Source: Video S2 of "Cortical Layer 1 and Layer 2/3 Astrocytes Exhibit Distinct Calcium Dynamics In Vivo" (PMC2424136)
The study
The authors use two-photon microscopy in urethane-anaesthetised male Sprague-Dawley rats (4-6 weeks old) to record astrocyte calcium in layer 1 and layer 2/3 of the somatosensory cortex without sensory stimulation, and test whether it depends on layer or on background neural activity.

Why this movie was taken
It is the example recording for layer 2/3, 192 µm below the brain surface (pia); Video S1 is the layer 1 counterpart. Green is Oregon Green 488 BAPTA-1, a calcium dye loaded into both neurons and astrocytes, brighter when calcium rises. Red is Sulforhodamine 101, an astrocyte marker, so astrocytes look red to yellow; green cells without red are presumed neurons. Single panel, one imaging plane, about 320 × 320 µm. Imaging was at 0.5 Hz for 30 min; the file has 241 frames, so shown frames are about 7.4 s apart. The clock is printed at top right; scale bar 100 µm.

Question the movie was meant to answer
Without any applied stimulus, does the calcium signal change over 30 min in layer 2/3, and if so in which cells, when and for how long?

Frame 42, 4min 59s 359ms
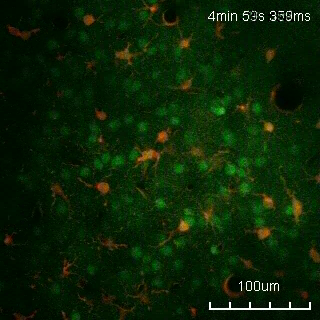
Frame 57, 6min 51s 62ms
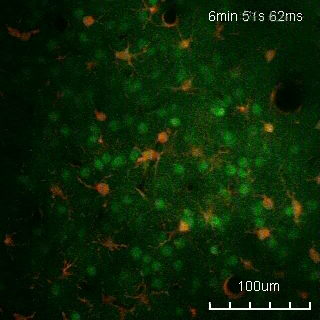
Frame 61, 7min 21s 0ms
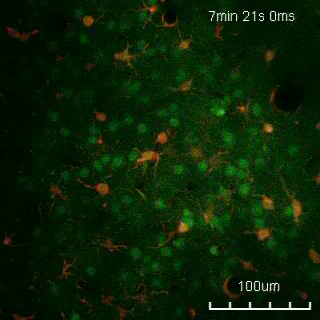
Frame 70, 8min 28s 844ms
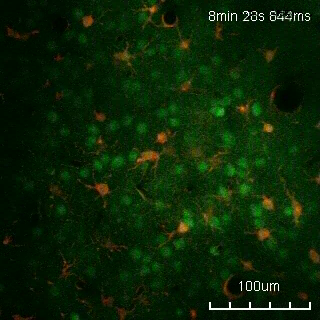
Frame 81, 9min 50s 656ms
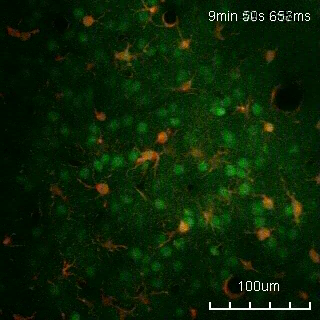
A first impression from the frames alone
The endfoot follows the cell body by 15 to 20 s, and only in the longer somatic rises. In three longer rises (from 3 min 30 s, 12 min 28 s and 17 min 34 s) OGB-1 rose first in the body and two to three samples later in the endfoot. Frame 103 shows the body raised while the endfoot is still at rest. Frames 35, 145, 148 and 151 show the endfoot raised. Short somatic rises (8 min 59 s, 11 min 28 s, 15 min 21 s, 19 min 34 s, 28 min 19 s) did not reach it. From other work, astrocyte signals often begin in fine processes, so a repeated body-first order is notable. Inference: a duration or amplitude threshold gates entry into the perivascular compartment.

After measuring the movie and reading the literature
Calcium reaches a vessel contact late, or fails
In one support cell of a rat's brain, 3 of 9 spontaneous calcium rises in the cell body were followed 13 to 23 seconds later by a strong rise in the contact on a small blood vessel, while the other 6 left little or no signal there.

First the limits: this is one astrocyte with three successes; no other pair could be tested, and the mechanism cannot be tested in this movie.

The astrocyte lies near the top edge and sends a thin curved process to a vessel about 11 um wide, outlined by an endfoot. Of nine clear calcium rises in the body, three reached the endfoot. In those three the endfoot passed half-rise 23, 13 and 14 s after the body, each time with a large one-sample jump; frames 103 and 104 show it by eye. The near part of the process followed the body within about 2 s, and the far part rose at 7-10 s in two of three events; in the other it was too dim. Drift, saturation and frozen image blocks do not explain this.

In the other six rises the endfoot changed by 2 +/- 0.9%, each within the quiet range, against 36-68% in the successes. All six were below what a filter fitted to the successes predicts, though one was close. Some measurements speak against a strictly all-or-none switch: the lower ring was already at 27-30% before the jump in the first event, and one 17% sample followed a failed rise. In the first event another process led the body by less than a sample, so where each rise begins is open.

What decides success is uncertain. In the paper's own 0.5 Hz trace of this soma (Fig. S1, cell 1), the tallest rise, near 9 min, failed, so peak size alone is not the gate. Duration sorts eight of nine; the rise at 19:35 lasted about as long as the weakest success and failed, just after the endfoot's longest response. Refractoriness is a guess from one event.

A second astrocyte touches the same vessel. Its body was flat in two events and rose about 65 s after the endfoot in the third, so it is an unlikely source. An unseen cell or outside drive remains possible.

The paper plots the two somata but, in what I opened, no endfoot or lag; Fig. 1, the still of this field, was left unopened. Spread into endfeet (review) and thresholded outward spread in mouse cortex are known. What is left is a spontaneous success/failure series in a single cell: a new case of a known kind, worth repeating in the raw data.

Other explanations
1. Outside or out-of-plane drive, or an endfoot of an unseen cell: about 20%. For: arc did not measurably rise in E2; E3 also raised neuropil by about 30% and later the lower cell. Against: 3 of 3 endfoot events followed a somatic onset and none occurred alone.
2. The endfoot belongs to the lower astrocyte at (186,44), Fig. S1 cell 2: about 10%. For: its process meets the same vessel. Against: its soma was flat in E1 and E2 and half-rose about 65 s after the endfoot in E3; its process followed the endfoot by 5, 9 and 7 s in 3 of 3, about one sample or less. Part of the ring may still be its own.
3. Graded (proportional) filtering instead of a threshold; it competes on the gate, not on the order: about 30% for the gate. For: early 27-30% signal at the lower ring in E1, the 17% sample after the rise at 94, failure mean slightly above zero, three successes only. Against: 6 of 6 failures below the filter prediction.
4. Drift, focus, codec or saturation: under 5% for the main effect. Slow focus drift does affect the arc and the somatic baseline near frame 162.

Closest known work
Nearest, opened: PMC11649242 (Lines 2024). Same: mouse cortex in vivo, a threshold, then outward spread after the soma fires. Differs: sensory-evoked, threshold for soma entry; passages read give no endfoot success/failure. 
PMC4354411 (opened; review): calcium spreads through processes into perivascular endfeet; an endfoot signal from IP3 uncaging did not spread back to the body (citing Straub 2006; primary paper not opened). Differs: mainly evoked and slice work.
PMC7758506 (opened): evoked soma, arbor and endfoot responses heterogeneous, awake mouse.
PMC387267 (opened): spontaneous astrocyte calcium in rat cortex at 0.5 Hz, end feet shown anatomically; no lag in passages read.
PMC12204480 and PMC11089000: opened, keyword reads returned no match, so they are not excluded; abstract of PMC11089000 reports centripetal spread.
Left as new: a spontaneous series in one rat astrocyte in vivo in which 3 of 9 somatic rises reach the endfoot, with lag, and somatic peak does not predict which. Ten searches were limited to titles and abstracts of open papers.

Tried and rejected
Vessel response: lumen width stayed near 11.0 px, about 10.6 px in E3; dark-pixel area fell in 3 of 3 events, but spill from the brighter ring can explain that, so no constriction is claimed. Replication at other walls and in S1: no testable pair. Arc timing in E2: below noise, arc dim. Pure amplitude gate: rejected. Clean duration gate: not upheld (frame 159). Strict all-or-none wording: withdrawn because of the early graded signal in E1 and the 17% sample after the rise at 94.

